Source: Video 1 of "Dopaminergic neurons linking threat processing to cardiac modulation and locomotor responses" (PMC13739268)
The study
The authors record heartbeat and behaviour together in tethered adult Drosophila, use air puffs as a mechanical threat, and look for neurons that link threat to the heart and to behaviour.

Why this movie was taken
It illustrates the basic recording set-up. A fly, glued by its dorsal thorax and abdomen to a coverslip, stands on an air-supported foam ball (8 mm) under 850 nm infrared light. Genotype is not stated for this movie. One air puff (50 mL/min, 0.5 s in this experiment), delivered from in front of the fly, comes mid-movie; red text in the top left panel marks it. Bottom left: side view, with blue dots and lines for automatically tracked body parts (leg joints, eye, neck, haltere, abdomen tip). Top right: raw view through the dorsal cuticle of the conical chamber, the heart chamber nearest the thorax. Bottom right: optical flow between consecutive frames; colour gives direction of motion (see wheel), used to detect heart contraction and relaxation. Cameras ran synchronised at 70 Hz; playback is 0.25 speed. No scale bar or clock.

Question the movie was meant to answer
Do the heartbeat and the fly's behaviour change around an air puff, and if so how and when?

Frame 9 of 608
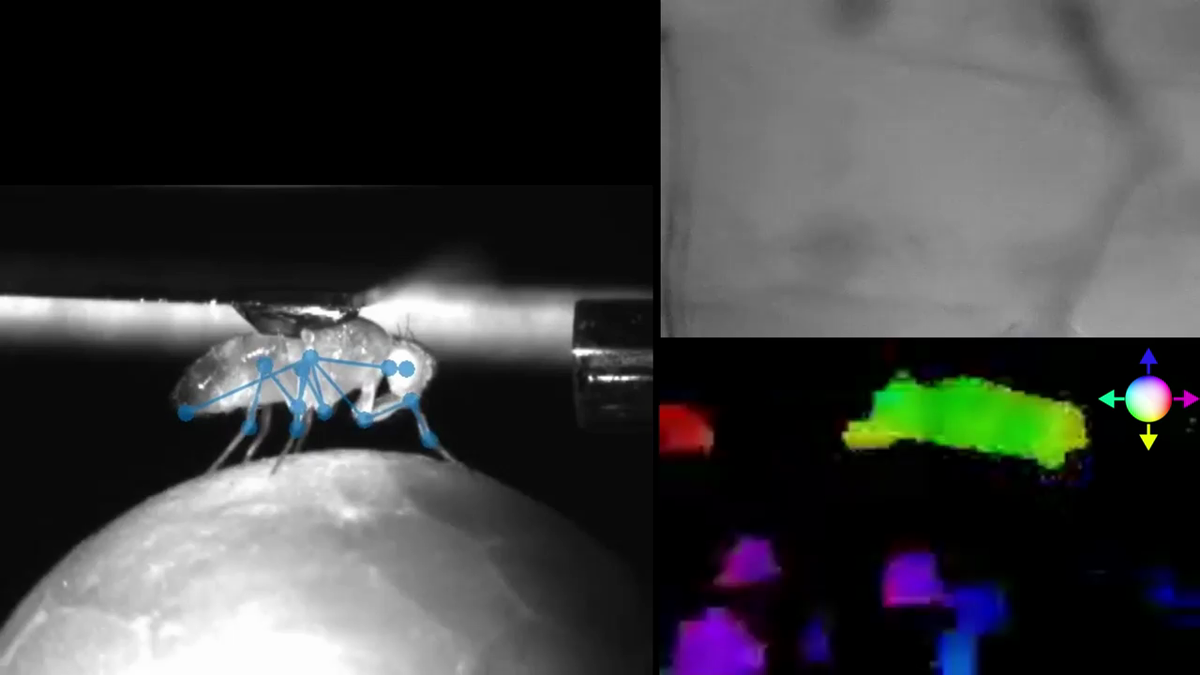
The fly's heart is a muscular tube under the dorsal abdominal cuticle, and its widest part, the conical chamber, lies next to the thorax. Work in other flies shows that its cardiomyocytes generate their own rhythm. Each contraction squeezes hemolymph along the tube, relaxation lets it refill through valved openings (ostia), and the adult heart can reverse its pumping direction. Motor and peptidergic neurons innervate it, so the nervous system can modify this intrinsic beat. Legs are driven separately, by motor neurons in the ventral nerve cord under descending control from the brain. A frontal air puff probably excites antennal and bristle mechanosensory neurons; the experiment asks whether that threat signal reaches both heart and legs, and in what order.

The fly is now in its pre-stimulus state: no puff is marked, and it stands with its legs on the ball, although one frame cannot distinguish standing still from a step. The heart appears to be contracting. Tissue along one side of the chamber moves inward while patches along the opposite side move toward it, as expected when the walls converge in systole. Because the walls are faint through the cuticle, this motion is the clearer evidence. Beat rate and regularity need a sequence of frames.

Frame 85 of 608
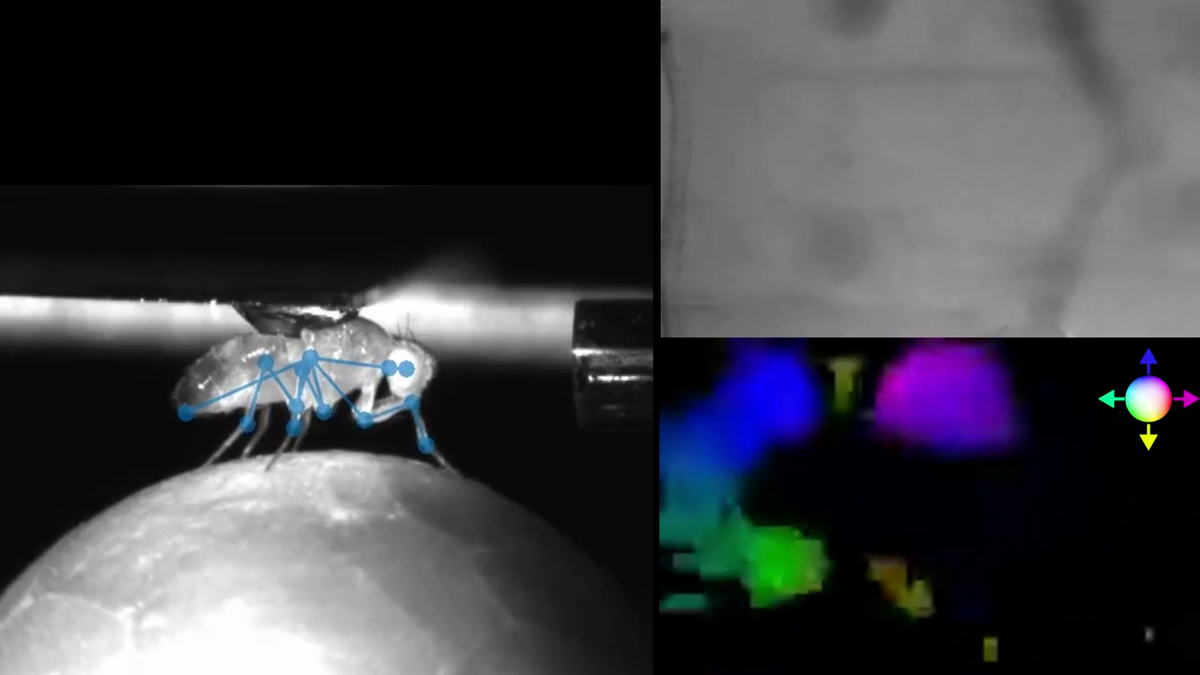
The heart beats steadily while the fly stands unstimulated, and by the current frame it is relaxing after its third contraction. The long wall and one end of the chamber move outward while patches on the opposite side move away from them, as expected in diastole, when the chamber widens and probably refills through its ostia. Since the opening systole it has relaxed, rested wide, contracted, relaxed and contracted again. This repeated, opposed motion supports the earlier reading of systole; a whole-abdomen shift would carry both sides the same way.

The end-systoles lie 32 to 34 movie frames apart. At about 8.3 ms per movie frame, the interval implied by one 70 Hz camera frame at quarter-speed playback if the file plays at 30 frames per second, that is about 0.27 s, or 3.7 beats per second. In both full contractions the long wall starts moving at the end near the dark band and the opposite end follows roughly 20 to 40 ms later, so contraction probably travels along the chamber.

The legs take no step. They ride passively on the ball, which rocks about ten times a second. With no puff marked, this is the baseline for both.

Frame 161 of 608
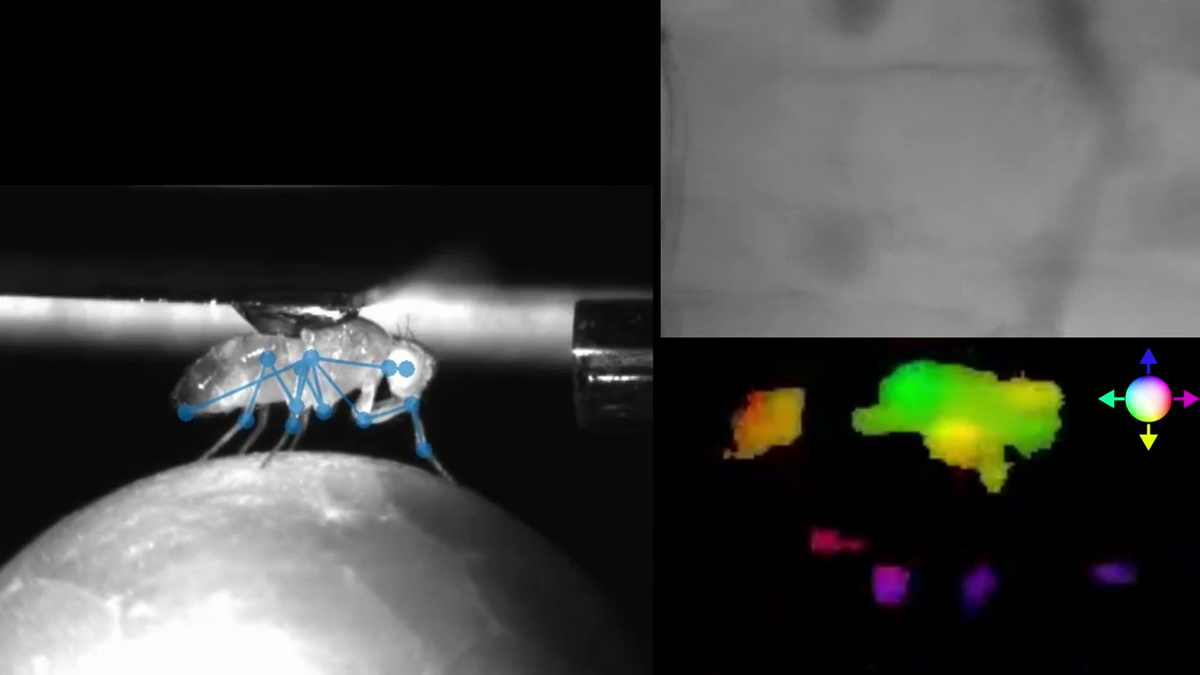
The heart speeds up while the fly stands unstimulated. Three contractions begin in this interval, and their spacing shortens from about 34 movie frames before the first to 28 and then 24, or from 0.28 to 0.20 s at 8.3 ms each. Between contractions the chamber also rests wider than it did in the first second, so each squeeze starts from a fuller state. The rhythm has therefore risen from under 4 to about 5 beats per second without any puff.

The order of contraction changes too. In the earlier beats the end near the dark band moved first; now the opposite end of the long wall moves first or almost together with it, and the motion then spreads toward the band. The lead is only about 10 ms, near the sampling limit, but it is the same in all three beats. This is probably a spontaneous reversal of the heartbeat, which Drosophila hearts are known to make, with CCAP and glutamate favouring opposite directions in other work (PMC2944847).

The legs only follow the rocking ball, without a step, and no puff is marked. The change belongs to the heart's own rhythm or its standing neural input.

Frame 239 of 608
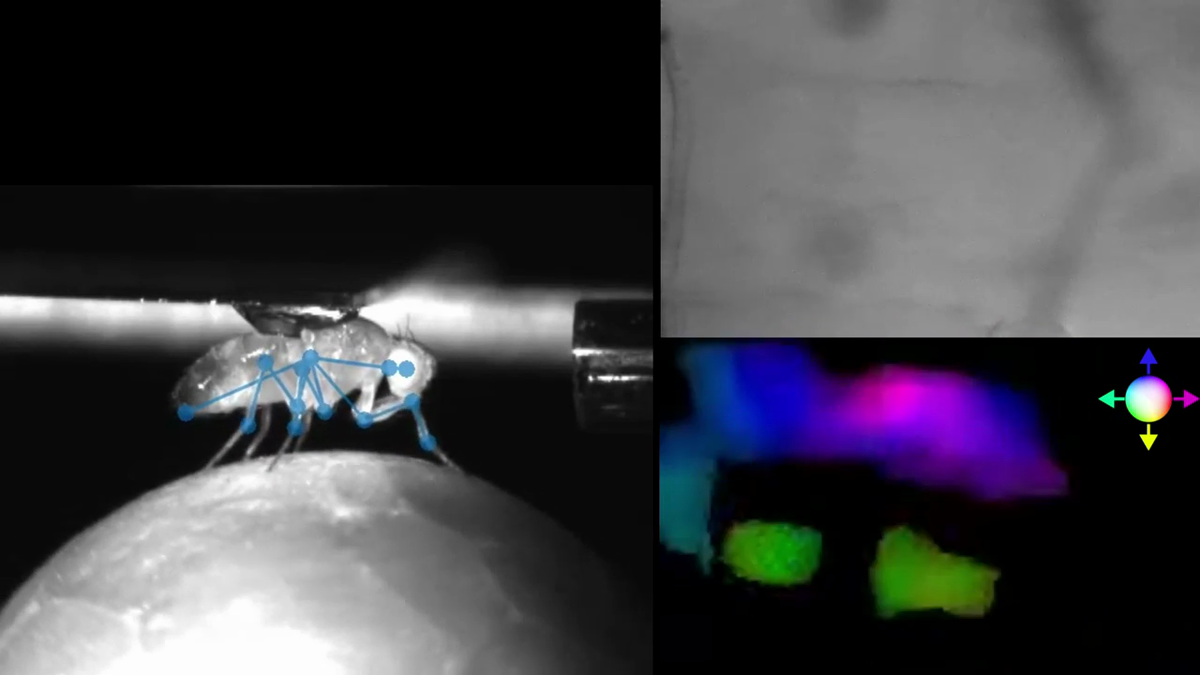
The heart holds a fast, regular rhythm while the fly stands unstimulated, and the chamber is now widening from a contracted state. The long wall and one end move outward while patches on the opposite side move the other way, as expected in early diastole. The faint long wall still lies farther inward than in the preceding diastole, so refilling has only just begun.

Three more contractions occur here, 22 to 26 movie frames apart, or about 0.18 to 0.22 s, close to 5 beats per second. The wall is briefly still twice in each beat: for a few movie frames at its innermost position, when the cardiomyocytes are probably still shortened, and for longer when the chamber is wide. Each stroke has almost the same amplitude and each systole lasts about 80 ms, so the fly approaches the puff with an even beat. The end opposite the dark band still leads slightly each time, so the probable direction of contraction has not changed again.

The legs ride on the rocking ball without a step cycle. No puff is marked, so this fast rhythm is the nearest baseline for any response.

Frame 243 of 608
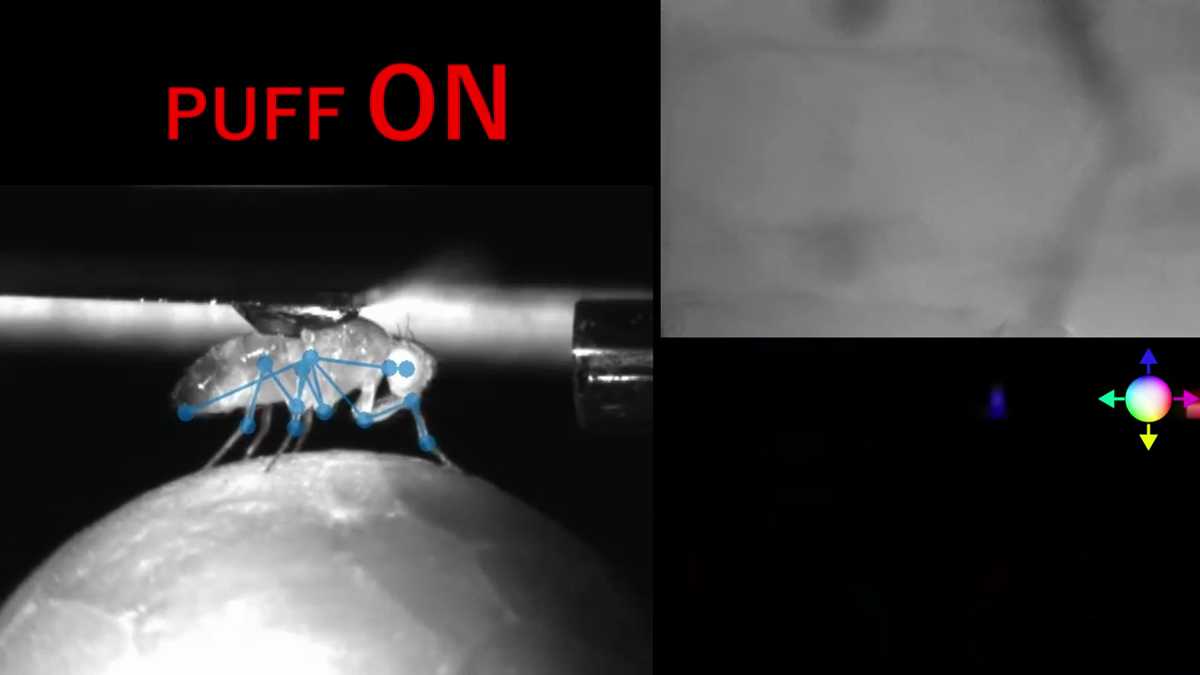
The heart has completed the relaxation it began before the puff, and it is now wide and nearly still as the puff comes on. The long wall keeps moving outward, away from patches on the opposite side, but over a shrinking area. By the current frame it lies clearly farther out and almost all wall motion has stopped. This supports the earlier reading of early diastole: the chamber widens quickly, then settles, probably filled before the next systole.

Because the widening started before the puff was marked, it belongs to the ongoing rhythm. The present stillness cannot be called a cardiac response either, since similar pauses occurred in every baseline beat; the test is whether the next contraction is delayed.

The legs hold their stance, with no step or startle visible, and the head and its aristae have not moved. At about 8.3 ms per movie frame, at most some 17 ms have passed since the mark appeared. Air has probably not yet reached the antennae and bristles, so no sensory signal could yet have reached heart or leg muscles.

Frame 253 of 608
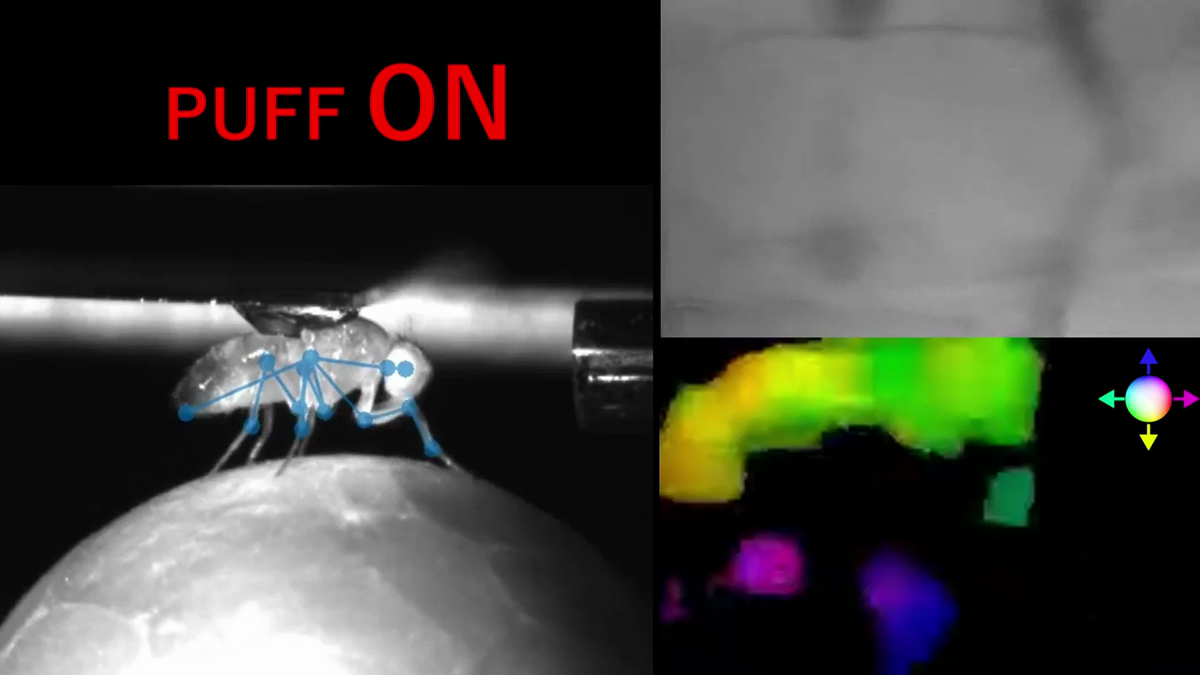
The heart enters its next contraction while the puff is still on, so the threat has not arrested the beat. The conical chamber stays wide and nearly still after the puff begins, then its long wall moves inward. By the current frame this inward motion has spread to both ends, while patches opposite move toward it: a squeeze from several sides, as expected when the cardiomyocytes shorten in systole and push hemolymph out.

The contraction first shows about 70 ms after the mark and 24 movie frames, or 0.20 s, after the previous one began. That is the baseline interval, so this beat comes on time and fits the ongoing rhythm.

The first visible effect on the fly comes at the same moment. The head, still until then, jerks slightly and its aristae blur, again about 70 ms after the mark. This is probably when the air arrives and bends the antennae, which would excite wind-sensitive Johnston's organ neurons; a reflex head movement is also possible. The legs and ball show only the rocking seen throughout the baseline, so no leg reaction is visible yet.

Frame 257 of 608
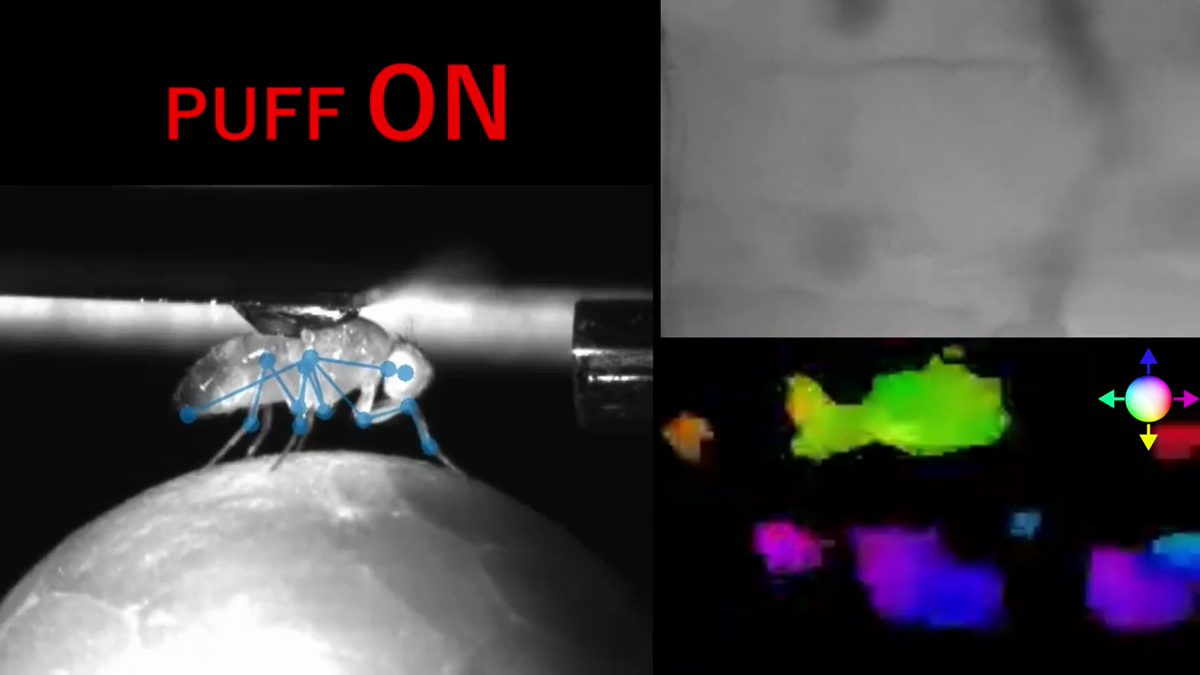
The heart carries its systole further, and the conical chamber narrows markedly while the puff is still on. The faint long wall now lies well inward of its earlier position. Its moving area shrinks, especially toward one end, while inward motion on the opposite side spreads. The two sides are therefore still converging, and the long wall may be nearing the end of its stroke as its cardiomyocytes approach full shortening, probably expelling hemolymph. New motion beyond the dark band at the other end could be adjoining heart tissue contracting or tissue pulled along; it does not establish pumping direction.

This strengthens the earlier reading that the puff has not arrested this beat, which follows the same course as those before it. A slowing could still appear in later intervals.

The head stays slightly tipped and the aristae remain blurred, as expected if air is now flowing past them. The legs barely shift and take no step, so about 0.12 s after the mark the antennae have probably been stimulated for some 50 ms without a visible leg response.

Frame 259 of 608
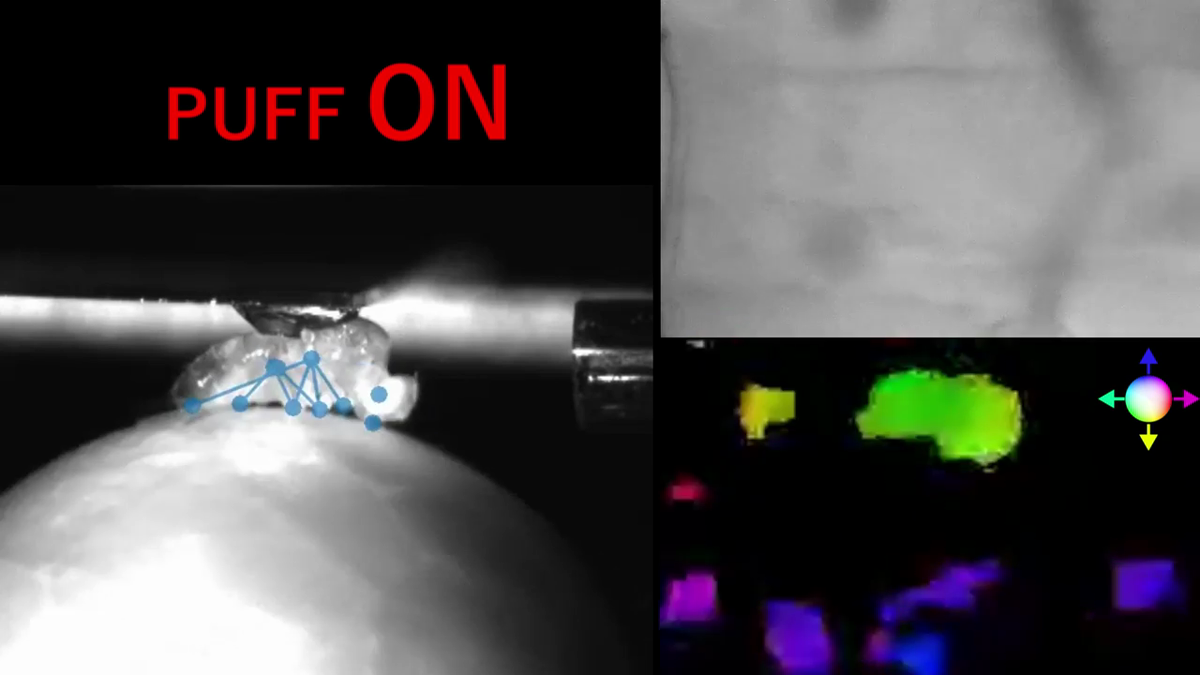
The fly has made its first large motor response while the heart is still in systole. Within two movie frames (about 17 ms), and about 0.13 s after the mark, the ball rises by roughly half a millimetre against the fly's underside, and the space the legs spanned almost disappears. The head tips down and the extended foreleg is no longer visible. Because the thorax is glued, the fly cannot crouch; most likely its gripping legs flex together and pull the light ball up, probably through descending commands to leg motor neurons. The puff could have lifted the ball, but the head had already been moving in the air for some 60 ms without it, and the lift far exceeds the ball's usual rocking. The tracked leg points are unreliable here.

The long wall creeps slightly farther inward while patches opposite still move toward it, as the fixed dark spots nearby hold position. This supports continued contraction rather than a shifted abdomen, although the view brightens, which could distort the flow. Any change in heart rate must appear in later beats.

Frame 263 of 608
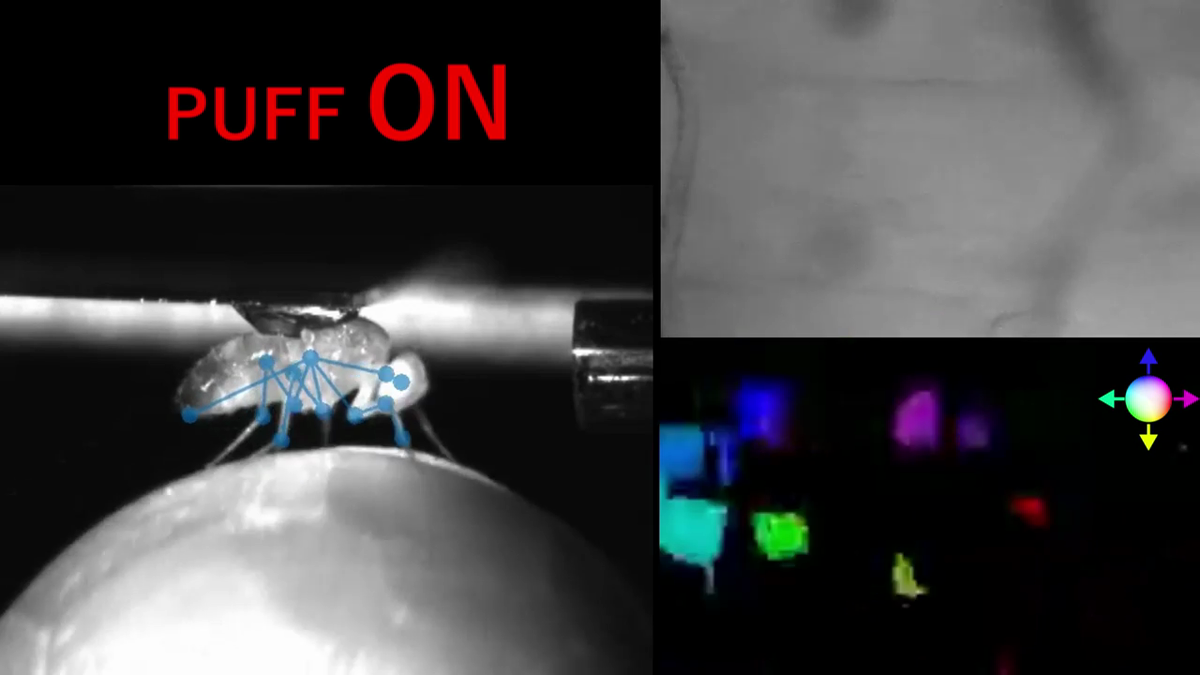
The fly ends its brief flexion and re-extends its legs, while the heart passes from late systole into early diastole. The ball is still held against the underside about 17 ms after the lift, then drops within the next 17 ms. The head lifts, and fore and hind legs again span the gap. Active extension probably pushes the ball away, though releasing the grip would also let it fall. The quick pull and reversal fit a startle-like reaction better than sustained walking. The ball's changed surface pattern suggests it also rolled.

The heart first goes almost still, then its long wall and one end begin moving outward while small patches opposite move away. The faint long wall lies slightly farther inward than before, so the chamber has probably just passed peak contraction and is starting to refill. These patches are sparse, and the dimming view could distort them. The beat thus appears to continue through the leg movement; any rate change needs later intervals.

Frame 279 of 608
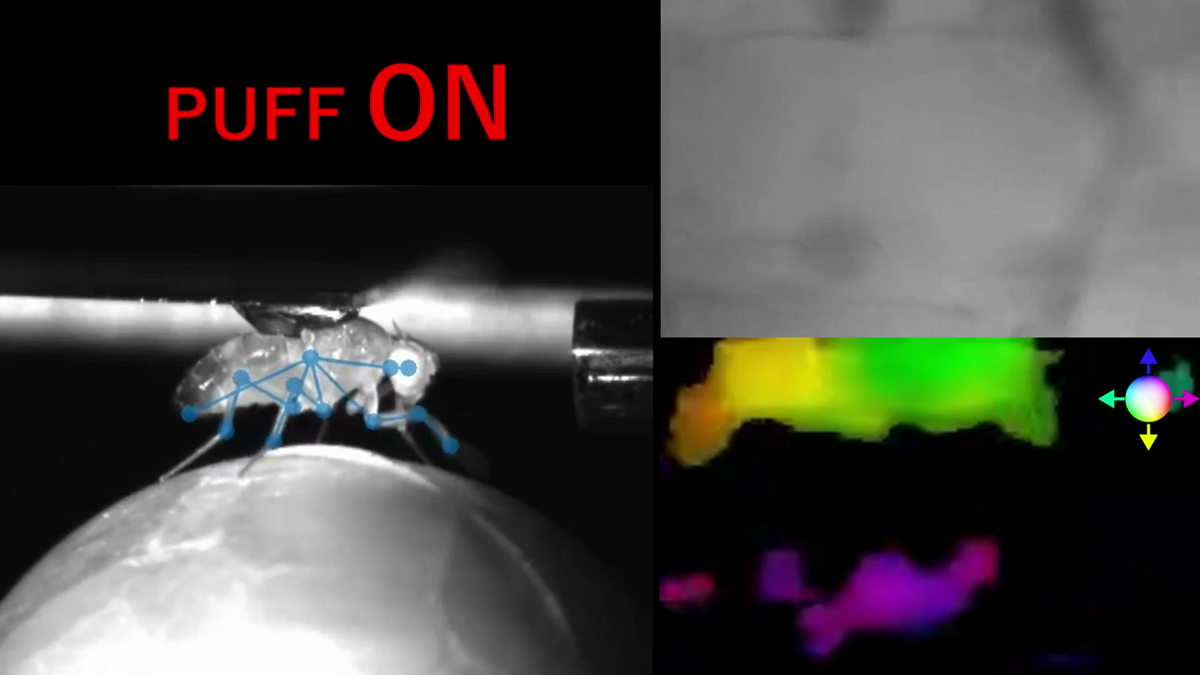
The heart completes its diastole and starts another systole while the puff is still on, so the leg startle did not stop the rhythm. The walls move outward, settle with the chamber wide, then the long wall begins moving inward in small patches. By the current frame both sides converge broadly. This contraction starts about 26 movie frames, or 0.22 s, after the last one, close to the 0.20 s baseline. No clear slowing is visible yet, although one interval cannot exclude a small change. The end opposite the dark band still moves first, as in the fast baseline beats.

The fly goes straight from re-extension into stepping. The far foreleg swings forward and lands, the mid and hind legs trail rearward, then the near foreleg lifts and reaches ahead, so the two forelegs have alternated. Meanwhile the ball rolls toward the abdomen by most of a millimetre, as it does when legs push backward in forward walking. These first steps, 0.2 to 0.3 s after the mark, are probably patterned by ventral nerve cord circuits, though frontal air may help roll the ball.

